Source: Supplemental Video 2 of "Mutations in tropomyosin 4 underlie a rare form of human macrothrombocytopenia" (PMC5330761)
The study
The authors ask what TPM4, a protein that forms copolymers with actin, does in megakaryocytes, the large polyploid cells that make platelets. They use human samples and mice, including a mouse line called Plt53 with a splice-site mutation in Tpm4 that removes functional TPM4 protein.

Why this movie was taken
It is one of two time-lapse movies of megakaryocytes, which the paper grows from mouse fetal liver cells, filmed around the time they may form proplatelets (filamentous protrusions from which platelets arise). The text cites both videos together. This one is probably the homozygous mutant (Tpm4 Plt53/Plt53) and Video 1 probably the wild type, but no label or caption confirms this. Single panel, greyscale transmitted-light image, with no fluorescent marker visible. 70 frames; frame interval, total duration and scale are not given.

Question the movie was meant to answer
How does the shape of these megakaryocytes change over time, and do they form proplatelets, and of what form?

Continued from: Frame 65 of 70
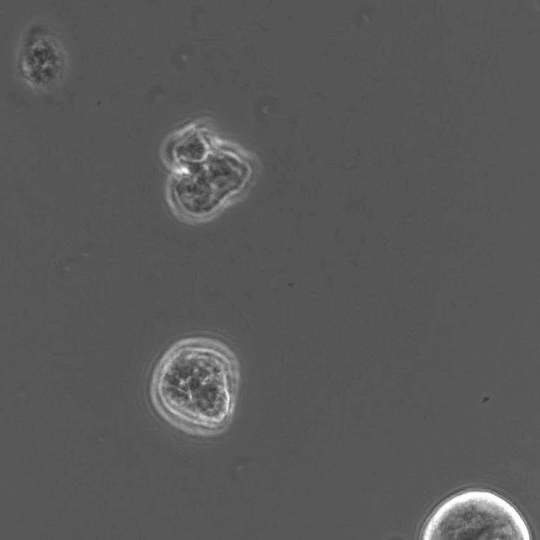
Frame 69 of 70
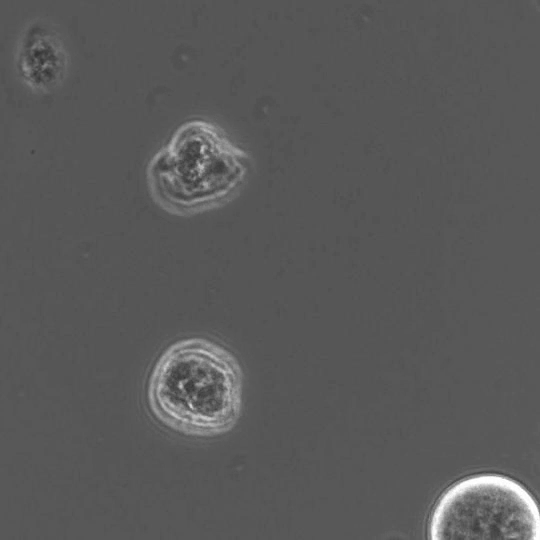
The upper megakaryocyte takes its small lobe back into the body, so this lobe too was temporary. The form holds through frame 66. In frame 67 the lobe's closed contour opens and the bright notch beside it weakens; by frame 68 dark granules run without a break from lobe into body. By frame 69 they form a central mass under a rounded dome, with a wider pale periphery on the side facing the lower cell. Release of contraction at the notch probably lets cytoplasm flow back, though tilting could overlay the two parts. The shared granular mass favours one folded cell over an attached neighbour. A short pointed corner sharpens on one flank, but it is a fold or small protrusion, not a shaft. After 69 frames of vigorous reshaping, neither of these megakaryocytes has made a recognisable proplatelet; without confirmed genotype or a control here, that cannot be assigned to TPM4 loss.

The lower megakaryocyte's core rounds up and its peripheral zone evens out, again reversing a mild asymmetry. The rounded cell at the field's edge drifts further in, without changing shape.

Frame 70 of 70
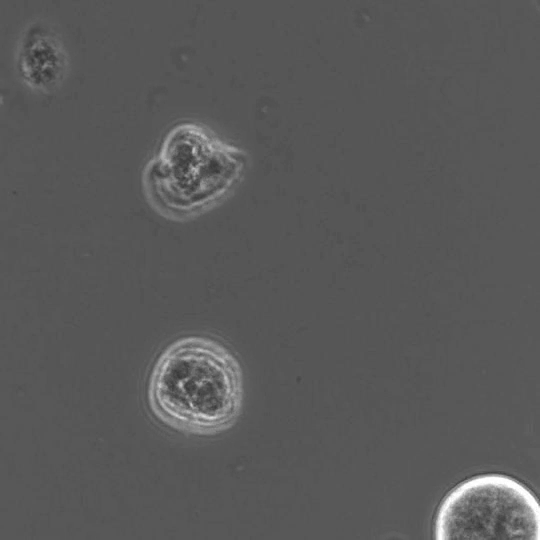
The upper megakaryocyte ends the movie still reshaping its cortex, now only slightly. The notch between its dome and the paler body sharpens around a small dark fold, the flank below the pointed corner straightens, and the dome and pale periphery shift sideways while the corner stays nearly fixed. Renewed contraction at the notch probably causes this, perhaps with a small turn of the cell around a corner that is weakly anchored. The granular mass keeps its pattern and still runs from dome into body, which again favours one folded cell. The corner has not lengthened into a shaft.

The lower megakaryocyte is essentially unchanged, and the rounded cell at the field's edge moves slightly back outward, as loose attachment predicts.

So, over the whole movie, one cell cycles through blunt arms and folds and the other stays round, with no recognisable proplatelet from either. Defective extension, immaturity or poor culture conditions could each explain this; two cells of unconfirmed genotype cannot decide.

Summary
From other work, megakaryocytes turn an internal membrane reserve into proplatelets: microtubules lengthen the shafts, while cortical actin and myosin II resist or shape them. TPM4 could tune that cortex, because its short isoform favours myosin IIA recruitment to actin and slows its release under load (PMC4742800).

Here one megakaryocyte reshaped throughout while the lower one stayed near-spherical. The upper cell pushed out a blunt lobe (frame 4), withdrew it (5 to 6), notched (12) and unfolded into a bean shape (13). It then cycled through a bent arm (15 to 16), large-and-small lobes (17 to 24), a thick arm that was taken back (33 to 41), another blunt arm (53 to 58), folded stacks (59 to 60) and a small lobe taken back in by frame 68. It ended as a domed body with one short pointed corner (70). Its footprint stayed within roughly a sixth of its mean, so it changed shape without spreading. Uneven actomyosin contraction probably drove this, mixed with turning of a weakly attached cell, which rocked one way and then back (frames 23 to 29). Both cells took long steps over frames 12 to 17, in different directions, so a shared disturbance may explain some of the movement. The lower cell showed only mild, reversible changes, including a brief egg shape (60 to 64).

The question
The movie answers the question partly. The upper megakaryocyte changes shape continually, through lobes, folds and short thick arms, whereas the lower one stays nearly round. Neither makes a recognisable proplatelet: the most shaft-like forms (frames 15 to 16, around 37, and 53 to 58) are wide, blunt and withdrawn, and the pointed corner in frame 70 has not lengthened. Frames 1, 13, 24, 55 and 70 show this range.

The paper's other movie shows what success looks like. A round cell there loses its shape, also passes through lobes and blunt arms, but then spreads its footprint about eightfold and branches into many thin shafts. Blunt arms are therefore not abnormal in themselves; what is missing here is the spreading and thinning that follow them.

The movie cannot say why. Genotype is unconfirmed in both movies, duration and scale are unknown, and only two cells are followed here for the whole movie. A blunt process from an unseen cell moves in and out at the field's edge (frames 13 to 58), and its form cannot be judged. Failed extension, immaturity, ill health or poor culture conditions all remain possible, so a TPM4 effect cannot be inferred.

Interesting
1. The upper cell repeatedly makes thick arms and lobes but loses them, often within one frame interval. Contraction may overcome extension before microtubules stabilise a shaft. If TPM4 is absent, however, weaker myosin IIA recruitment would be the simpler prediction; fetal liver megakaryocytes with a mutant myosin IIA still make proplatelets, with short, thick shafts (PMC3748045). The reversals are clear, but the cause is a guess because turning contributes. Low-dose blebbistatin, with live tubulin and actin probes in 3D and both genotypes, would test it.

2. Two neighbouring megakaryocytes in the same dish behave very differently. They could differ in maturity, ploidy or health. The lower cell is round but lacks the brilliant rim of the rounded cell that enters late and of the starting cells in the other movie, which could mean that it is flatter or has lost mass. The contrast is certain for this pair, but its cause is unknown. Tracking many cells, then staining them for DNA content, CD42 and viability, would separate these options.

3. The upper cell's small lobe keeps reappearing and, by frame 68, shares a continuous granular mass with the body. It may be a recurrent fold of one cell, for instance beside a lobed nucleus, or an attached small cell. I favour one cell with moderate confidence. Membrane and nuclear dyes with confocal stacks would decide.

